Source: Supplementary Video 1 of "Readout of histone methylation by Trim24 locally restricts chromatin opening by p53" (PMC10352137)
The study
The authors work in mouse embryonic stem cells in which the endogenous Trim24 protein carries a degron tag, so that adding the compound dTAG13 rapidly degrades it. They ask how Trim24, a cofactor of the transcription factor p53, affects p53 function on chromatin and the cells' response to stress.

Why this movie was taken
It shows living Trim24-degron cells without p53-activating drug. Left panel (DMSO): control. Right panel (Trim24 Deg): dTAG compound added to remove Trim24. Green is cytoplasmic GFP expressed by the cells; it marks the cells and does not report Trim24 or p53. In their image analysis the authors count flat, attached cells as live and round, detached, bright cells as dead. Spinning disk microscope, ×20 objective. The printed clock runs from 10 to 2410 min, 10 min per frame on average (the methods state 12-min intervals). Scale bar 50 µm. The main text cites the two videos in swapped order; the panel labels match the supplementary legend used here.

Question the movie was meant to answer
Does removing Trim24 change the growth or survival of these cells when p53 is not activated?

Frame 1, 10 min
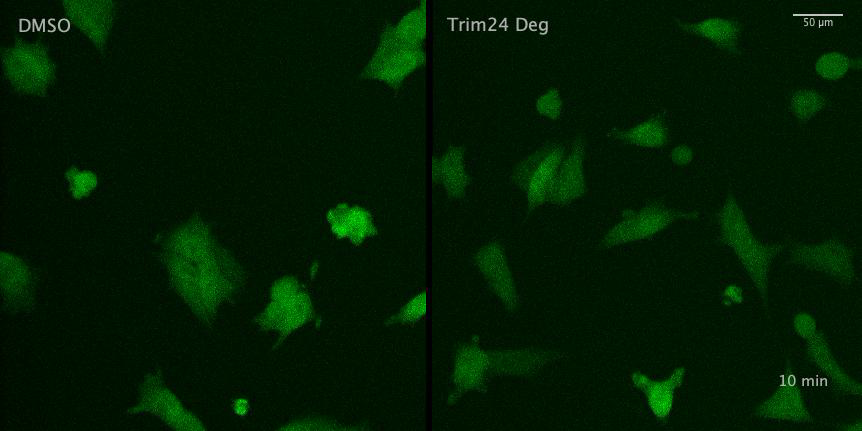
These are mouse embryonic stem cells, which divide fast (about every 12 hours in typical culture) and in doing so repeatedly round up and re-spread. In unstressed cells, Mdm2 is known to keep p53 low by ubiquitinating it. Trim24 is a chromatin reader that binds histone H3 unmethylated at lysine 4, and has also been reported as a p53 ubiquitin ligase, so losing it could plausibly release p53 to arrest or kill cells even without a drug. Here dTAG13 recruits a cellular ubiquitin ligase to the tagged Trim24, sending it to the proteasome. Over 40 hours, long enough for several divisions, the movie asks whether cells need Trim24 when p53 is quiet.

Both populations start sparse and mostly attached: cytoplasmic GFP fills flat, polygonal or spindle-shaped cells with tapering protrusions, as expected for live, adherent cells. A few compact or round cells appear in each panel, and two bright, lobed bodies in the control could be blebbing, dying cells, small clumps or cells still spreading; one frame cannot separate these, or mitotic rounding, from death. The Trim24-depleted field begins with more cells, so each population's growth must be judged against its own start. Trim24 loss and p53 activity themselves are not visible.

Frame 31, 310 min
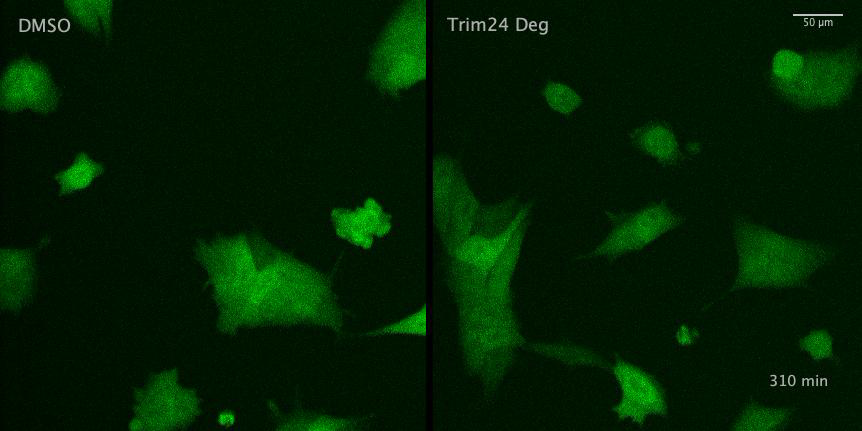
Cells in both conditions stay alive, motile and adhesive over these five hours, and at least one cell divides in each. In the control, the lobed body that stands alone draws into a single sphere at 90 minutes and splits into two equal spheres at 100, so it was a living cell entering mitosis; its daughters stay together as a lobed, blebbing cluster. Another lobed control cell extends processes, joins its larger neighbour by about 70 minutes and the group spreads. A third, small compact body begins to flatten by 310.

A Trim24-depleted cell near the field's edge divides in the same way: it is a sphere at 70 minutes, two at 80, and the daughters have spread by 120. Other depleted cells gather into an elongated group and a flat patch, where one cell rounds at 300 to 310 minutes. Mouse embryonic stem cells are known to form colonies through E-cadherin, probably the glue here, and merging explains much of the fall in separate outlines.

One small fragmented body per panel never spreads and is probably dead, but both were present at the start. No wave of rounding follows Trim24 loss, so it triggers neither widespread killing nor an immediate block to division.

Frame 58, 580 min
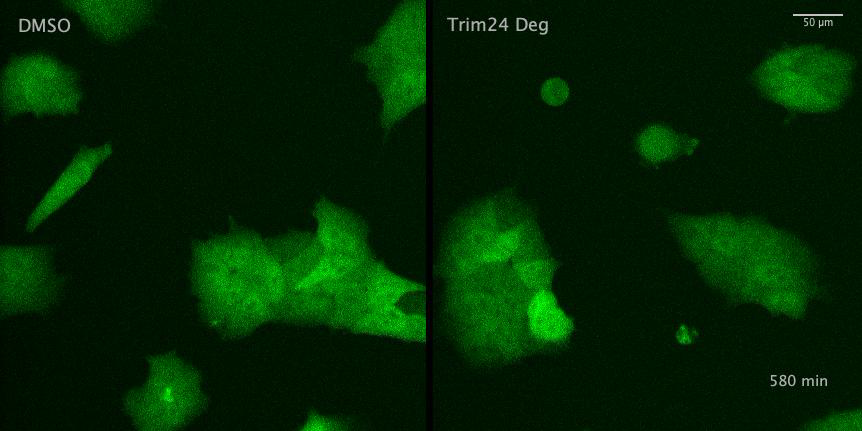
Cells in both conditions keep building colonies and keep dividing. In the control, the lobed daughter cluster reaches the large group by 400 minutes and flattens into it, so its blebbing was not death. A control spindle cell rounds at 470, is two touching spheres at 490 and has re-spread by 530; other control cells split at 420 and 430, and rounded cells briefly open the large group at 460 to 480. The nearby dead-looking fragment, picked up at about 340 minutes, now moves with a living cell, either stuck to it or engulfed.

Among Trim24-depleted cells, one isolated cell is a sphere at 450 to 460 minutes and two spheres at 470, and a tethered cell rounds at 490 to 500, splits at 510 and is drawn into the elongated group. The cell that had rounded on the flat patch shows a smaller body beside it at 320, probably a third division. Rounding lasts only about 20 minutes in either condition, so these mitoses run at a similar pace. Two neighbours touch at 350 minutes and spread into one patch, which a small compact cell then reaches and joins by 560. The exception is a cell that never spread, is a tight sphere from 450 and dims by 580 minutes, far too long for mitosis, so it is probably dying.

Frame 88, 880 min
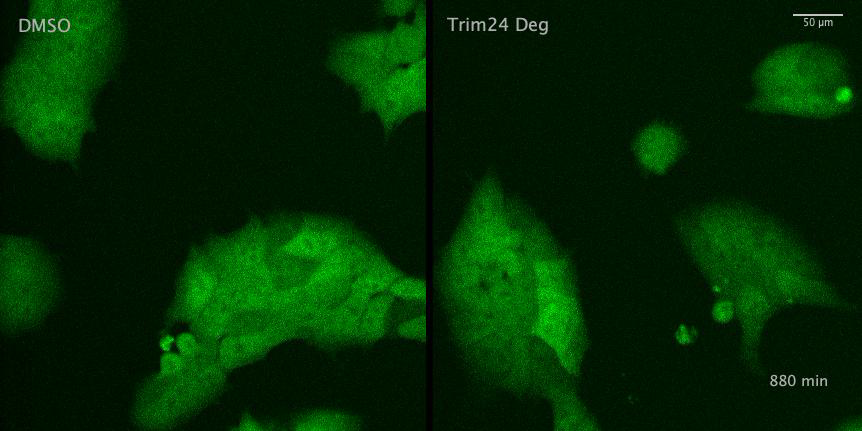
Control cells are joining into larger sheets, while the Trim24-depleted cells keep dividing but also show the clearer individual deaths. In the control, the spindle cell meets its neighbour by 670 minutes, and both become part of one patch by 830. The main colony takes in the fragment-carrying cell by 780 minutes. Gaps open among its cells then but close by 830, probably through shifting actomyosin tension and cadherin adhesion. At that junction one cell rounds at 870 and is two small spheres at 880, most likely a division beside the old fragment.

In the depleted field, the long-rounded cell fades to a ghost by 600 minutes, then drifts sideways after 670 and leaves the field by about 700, as a dead cell that has lost its GFP and its grip would. In the middle group a cell condenses at 740 to 750, scatters specks by 790 and sits outside the group as a sphere by 810, probably apoptosis with extrusion. A second compact, lobed body is pushed to the edge of the upper group from 760. Cells next to it round and part at 790, and several in the large colony round at 690 to 700, separate into smaller bodies at 710 and re-seal by 750, so proliferation goes on beside these deaths. The middle group then sends a long, thin arm toward the lower edge.

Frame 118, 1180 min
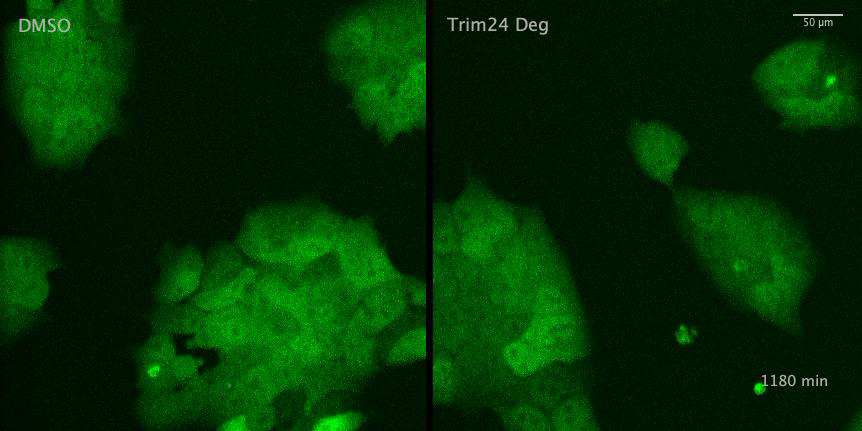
Both populations remain mostly alive: their colonies broaden and show more cell outlines, consistent with proliferation, though merging and edge traffic contribute. The control colony alternately contracts and heals. At 960 to 980 minutes several marginal cells round up and the sheet pulls back, leaving one cell isolated; by 1030 the margin has re-spread around it. At least one of the rounded cells parts into smaller bodies at 980, and another, round at 1050 to 1060, is lobed and dividing by 1070 to 1080. The scale of the retraction suggests that actomyosin tension also briefly beats adhesion. The round bodies of 880 minutes flatten, as new daughters would.

Trim24-depleted cells likewise open gaps and close them within 50 minutes, and the lone cell spreads and touches its neighbours by 1180. The thin arm of the middle group snaps between 900 and 910 minutes, and its tip is left behind near the lower edge, where it shifts about, then shrinks into a compact, bright body by 1080. This is probably a piece of cell without a nucleus rather than a dying whole cell. Both apoptotic bodies end up against or over their groups, the one in the middle group fading to a small spot. Neighbours may have engulfed or overgrown them, as mouse blastocyst cells engulf apoptotic neighbours (PMC8085119).

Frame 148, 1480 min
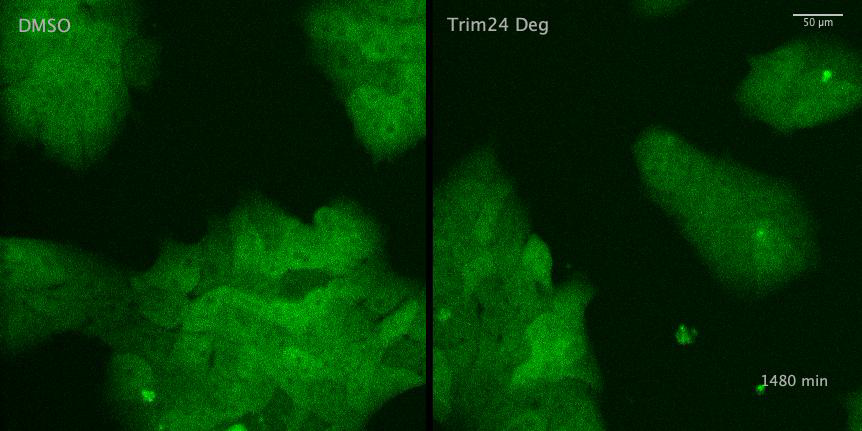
Both populations keep dividing within cohesive sheets, so a day after Trim24 removal neither survival nor mitosis has collapsed. In the control, the colony at the field's edge sends a thin bridge to the main colony by 1300 minutes, which broadens into a continuous sheet by 1480. Advancing protrusions probably make first contact and cadherin junctions then secure it. A cell at the upper colony's margin is a sphere at 1220 to 1230 and splits at 1240, and one inside the main colony splits at 1320; the gaps around them heal within about 40 minutes.

The Trim24-depleted cells do the same. A cell in the upper group parts into two at 1240 minutes, a dim cell at the large colony's margin at 1300, a brighter one at 1340 and another at 1450, each after rounding for about 20 to 30 minutes. Many of the brief gaps are therefore the space a mitotic cell leaves as it rounds. The lone cell's narrow contact widens by 1230 until it shares one smooth outline with its group. The body left by the snapped arm shrinks and dims, and the fragmented body never spreads. A new bright speck enters the large colony at the field's edge by 1400, probably debris or a dying cell. Living cells now cover about 54% of the control field and 35% of the depleted one, from 10 and 12%, but merging and edge traffic contribute.

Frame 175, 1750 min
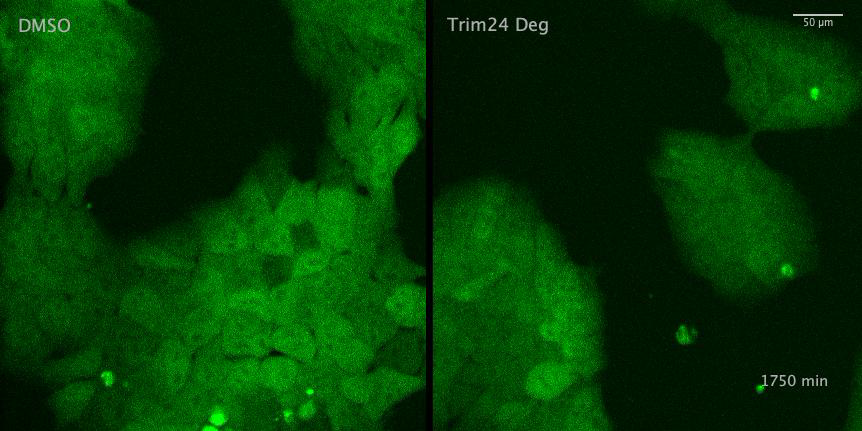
Colonies in both conditions keep fusing, and the clearest new cell loss is now in the control, which argues against Trim24 loss being needed for death here. A rounded lobe of the control's upper colony re-spreads into a broad bridge to the main sheet by 1570 minutes. Another colony's thin bridge forms by 1570, breaks by 1610, re-forms by 1660 and thickens into several strands by 1750, as if contractile tension outpaced young cadherin junctions until more cells joined.

Control cells go on dividing. A dim cell in the sheet rounds and parts into two at 1590 to 1600 minutes; both halves stay equally dim, as daughters sharing a low GFP content would. Another, beside the old fragment, is a sphere at 1680 and two at 1690. Bright round bodies accumulate at the sheet's lower edge from 1600, probably dying cells.

Trim24-depleted cells round or pull back at the colony margins at 1580, 1660 and 1710 minutes but re-spread within about 50 minutes, without a division I can resolve, and two groups touch through a narrow bridge by 1750. The bright, ring-like body in the middle group is what remains of the cell that condensed at 750 minutes; it travels with its neighbours, either inside one of them or stuck to the group, and has not been broken down in 1000 minutes.

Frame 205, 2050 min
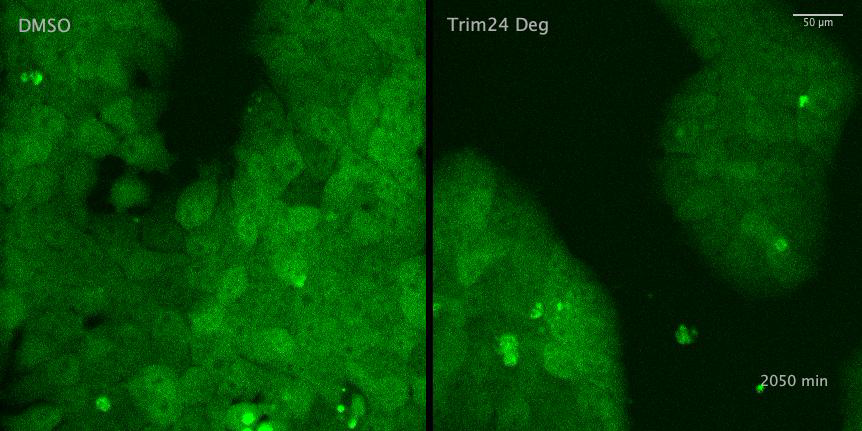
Cells in both conditions keep dividing and joining into cohesive tissue, and each loses a few individuals. In the control, fusion is fast: the upper colony joins the main sheet by 1850 minutes, and the strands on the opposite side fill in by 1900. Coverage rises from about 74 to 88% of the field. A cell rounded at 1790 is two at 1800, and others split at about 1850, 1920 and 2000. The gap that opens at the cleft is the same process: two neighbours round at 2010 to 2020, one splits at 2030 and the other by 2040, leaving smaller cells in the space by 2050. In the upper colony one cell bursts into bright lobes at 1770, which condense and persist, probably apoptosis.

The Trim24-depleted groups thicken their bridge by 1800 and merge into one smooth-edged colony by about 1970, as cadherin adhesion and cortical tension would favour; a round cell at their junction becomes two at 1890, so division continues there too. In the large colony one cell breaks into bright beads from 2010 minutes and a second, compact cell becomes lobed at 2050, both resembling apoptosis. The ring-like body juts from its group's edge at 1780 to 1800 and is then covered again, so it is at least partly exposed rather than safely digested. Depleted cells cover only about 46% of their field, up from 39%; colony compactness and edge traffic could explain this without slower division.

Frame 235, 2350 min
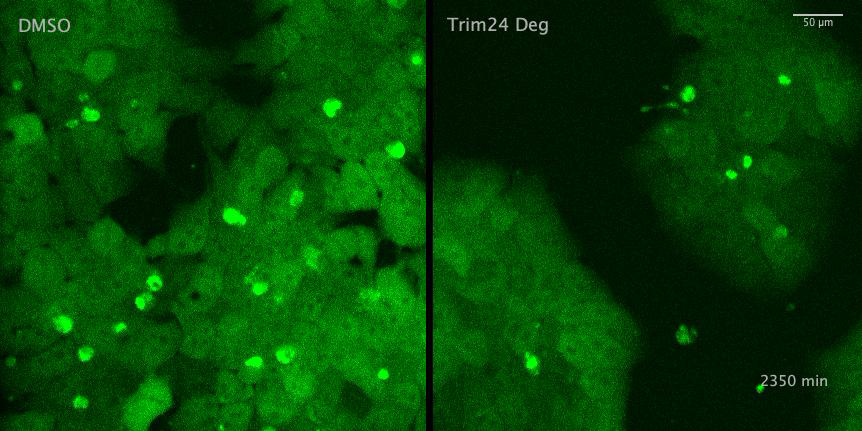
Cell death is now rising most visibly in the control, so Trim24 loss is not needed for it. Control cells become bright and ragged, then condense: one at 2100 minutes is compact by 2150, and two more at 2300 are compact by 2350. A lobed cell beside the cleft becomes a ring-like pair that never re-spreads. This blebbing, shrinkage and persistence fits apoptosis better than mitosis. Compact bright bodies in the control rise from about 8 at 2050 minutes to about 27 at 2350. Crowding, spent medium or light stress probably contributes; p53 involvement cannot be seen.

Trim24-depleted cells die more sparsely, with about 7 such bodies becoming 9: in the upper colony a granular patch at 2150 becomes two lasting bright bodies with specks by 2170, and a cell at its margin breaks up at 2320 into a round body trailing beaded fragments. The large colony's earlier lobed cell shrinks to specks and is nearly gone by 2200, perhaps engulfed or out of focus, but another there turns lobed at 2270 to 2280 and condenses by 2340. The control's larger cell number prevents calling Trim24 loss protective.

Depleted cells also still divide: a bright, rounded cell in the upper colony parts into two at 2230. Living cells remodel too, as the control gap closes by 2100, cells bridge the cleft by 2250, and the depleted colony's margin retracts at 2290 to 2310, then re-spreads.

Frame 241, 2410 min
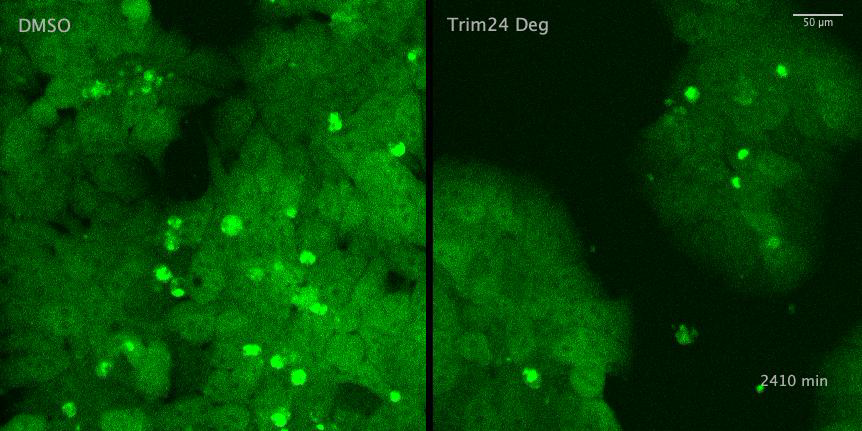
Control cells are still dying one at a time while their living neighbours seal the sheet. A ragged, bright cell at 2350 to 2360 minutes condenses into a compact body by 2380, and a granular patch beside it does the same. A cleft-edge cell becomes lobed by 2380. In the upper colony a granular cell breaks into a scatter of beads by 2400, as caspase-driven apoptosis could do. The cell that blebbed and condensed around 2300 becomes a smooth sphere by 2370 and stays so; after that sequence it is probably a corpse swelling late as its membrane fails, not a mitotic cell. Meanwhile cells close part of the cleft.

Trim24-depleted cells change less: the earlier bright bodies persist, a faint granular patch appears in the upper colony by 2410, and the large colony's margin pulls into a lobe and notch without visible death.

Over 40 hours, Trim24 loss without p53 activation causes no general survival failure here. The depleted field started with more cells and covered about 12% of its area against 10% in the control, yet ends at about 48% against 92%, so slower growth cannot be excluded from one field.

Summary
Mouse embryonic stem cells grow by dividing, migrating and joining colonies, probably through E-cadherin, while actomyosin tension opens and closes their contacts. In unstressed cells Mdm2 is known to keep p53 low, and in serum-grown mouse embryonic stem cells p53 is known to enforce little G1 arrest (PMC7013234); Trim24 and p53 are not visible here. At 10 minutes both fields hold sparse, mostly spread cells, more of them in the Trim24-depleted field. Cells in both fields divide: a spread cell rounds for about 20 minutes, splits into two spheres and its daughters re-spread, as at 100 and 490 minutes in the control and 80, 470 and 510 minutes after Trim24 loss. Such divisions continue in depleted cells at 1240 to 1450, 1890 and 2230 minutes. Control colonies join into sheets by 1480 minutes and cover about 92% of the field by 2410, although some of this comes from cells entering at its edges. Trim24-depleted cells lose a few individuals early: one long-rounded cell fades from 580 minutes and drifts away by 700, and two cells in the colonies condense between 740 and 760. The rest build smooth-edged colonies, two of which merge after 1750, leaving wide bare areas. From about 2050 minutes cells with apoptosis-like shapes accumulate, far more in the denser control.

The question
The movie answers this partly. For survival, Trim24 loss without p53 activation causes no general collapse: most depleted cells are attached at 580, 1480 and 2410 minutes, and compact bright bodies at 2410 number about 8, against about 29 in the control. In the companion movie, depleted cells also given doxorubicin have almost all rounded up by about 400 to 530 minutes, so such a collapse would have been seen. The control has many more cells, so this does not show protection, and the early losses leave a small survival cost at low density possible. For growth, Trim24 loss does not stop division or visibly prolong mitotic rounding, but the rate is unclear. Depleted cells start at about 12% coverage against 10%, yet reach only 35% against 54% at 1480 minutes and 48% against 92% at 2410. This could reflect longer intervals between divisions, early loss, tighter or thicker colonies, or edge traffic. One field per condition, without nuclear counts, cannot separate these.

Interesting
1. Trim24-depleted colonies become compact and smooth-edged (1480–2410 minutes), while control cells spread as a ragged sheet. Trim24 loss may shift the balance between cell–cell adhesion and spreading, or local density may explain it. Confidence is low. Test with replicate, density-matched fields, z-stacks, nuclear counts and division intervals, E-cadherin and phospho-myosin staining, and dTAG13 on untagged cells.

2. Death rises late, mainly in the crowded control: compact bright bodies go from about 8 at 2050 minutes to 29 at 2410, against 7 and 8 after Trim24 loss. Crowding, spent medium or light stress are likely causes. I am fairly confident of the rise, but not of its cause. Test by varying seeding density, medium renewal and light dose, with a caspase-3 reporter and p53-null cells.

3. Corpses inside depleted colonies have different fates. Bodies that condensed at about 750 to 760 minutes are still carried by their groups at 2410, whereas a lobed, probably dying cell of 2050 is nearly gone by 2200. Mouse blastocyst cells can engulf apoptotic neighbours (PMC8085119), but contact with living cells did not ensure clearance here; drift out of focus or GFP loss could look like clearance. Confidence is low. Test with membrane and acid-sensitive dyes, z-stacks and phagocytosis inhibitors.

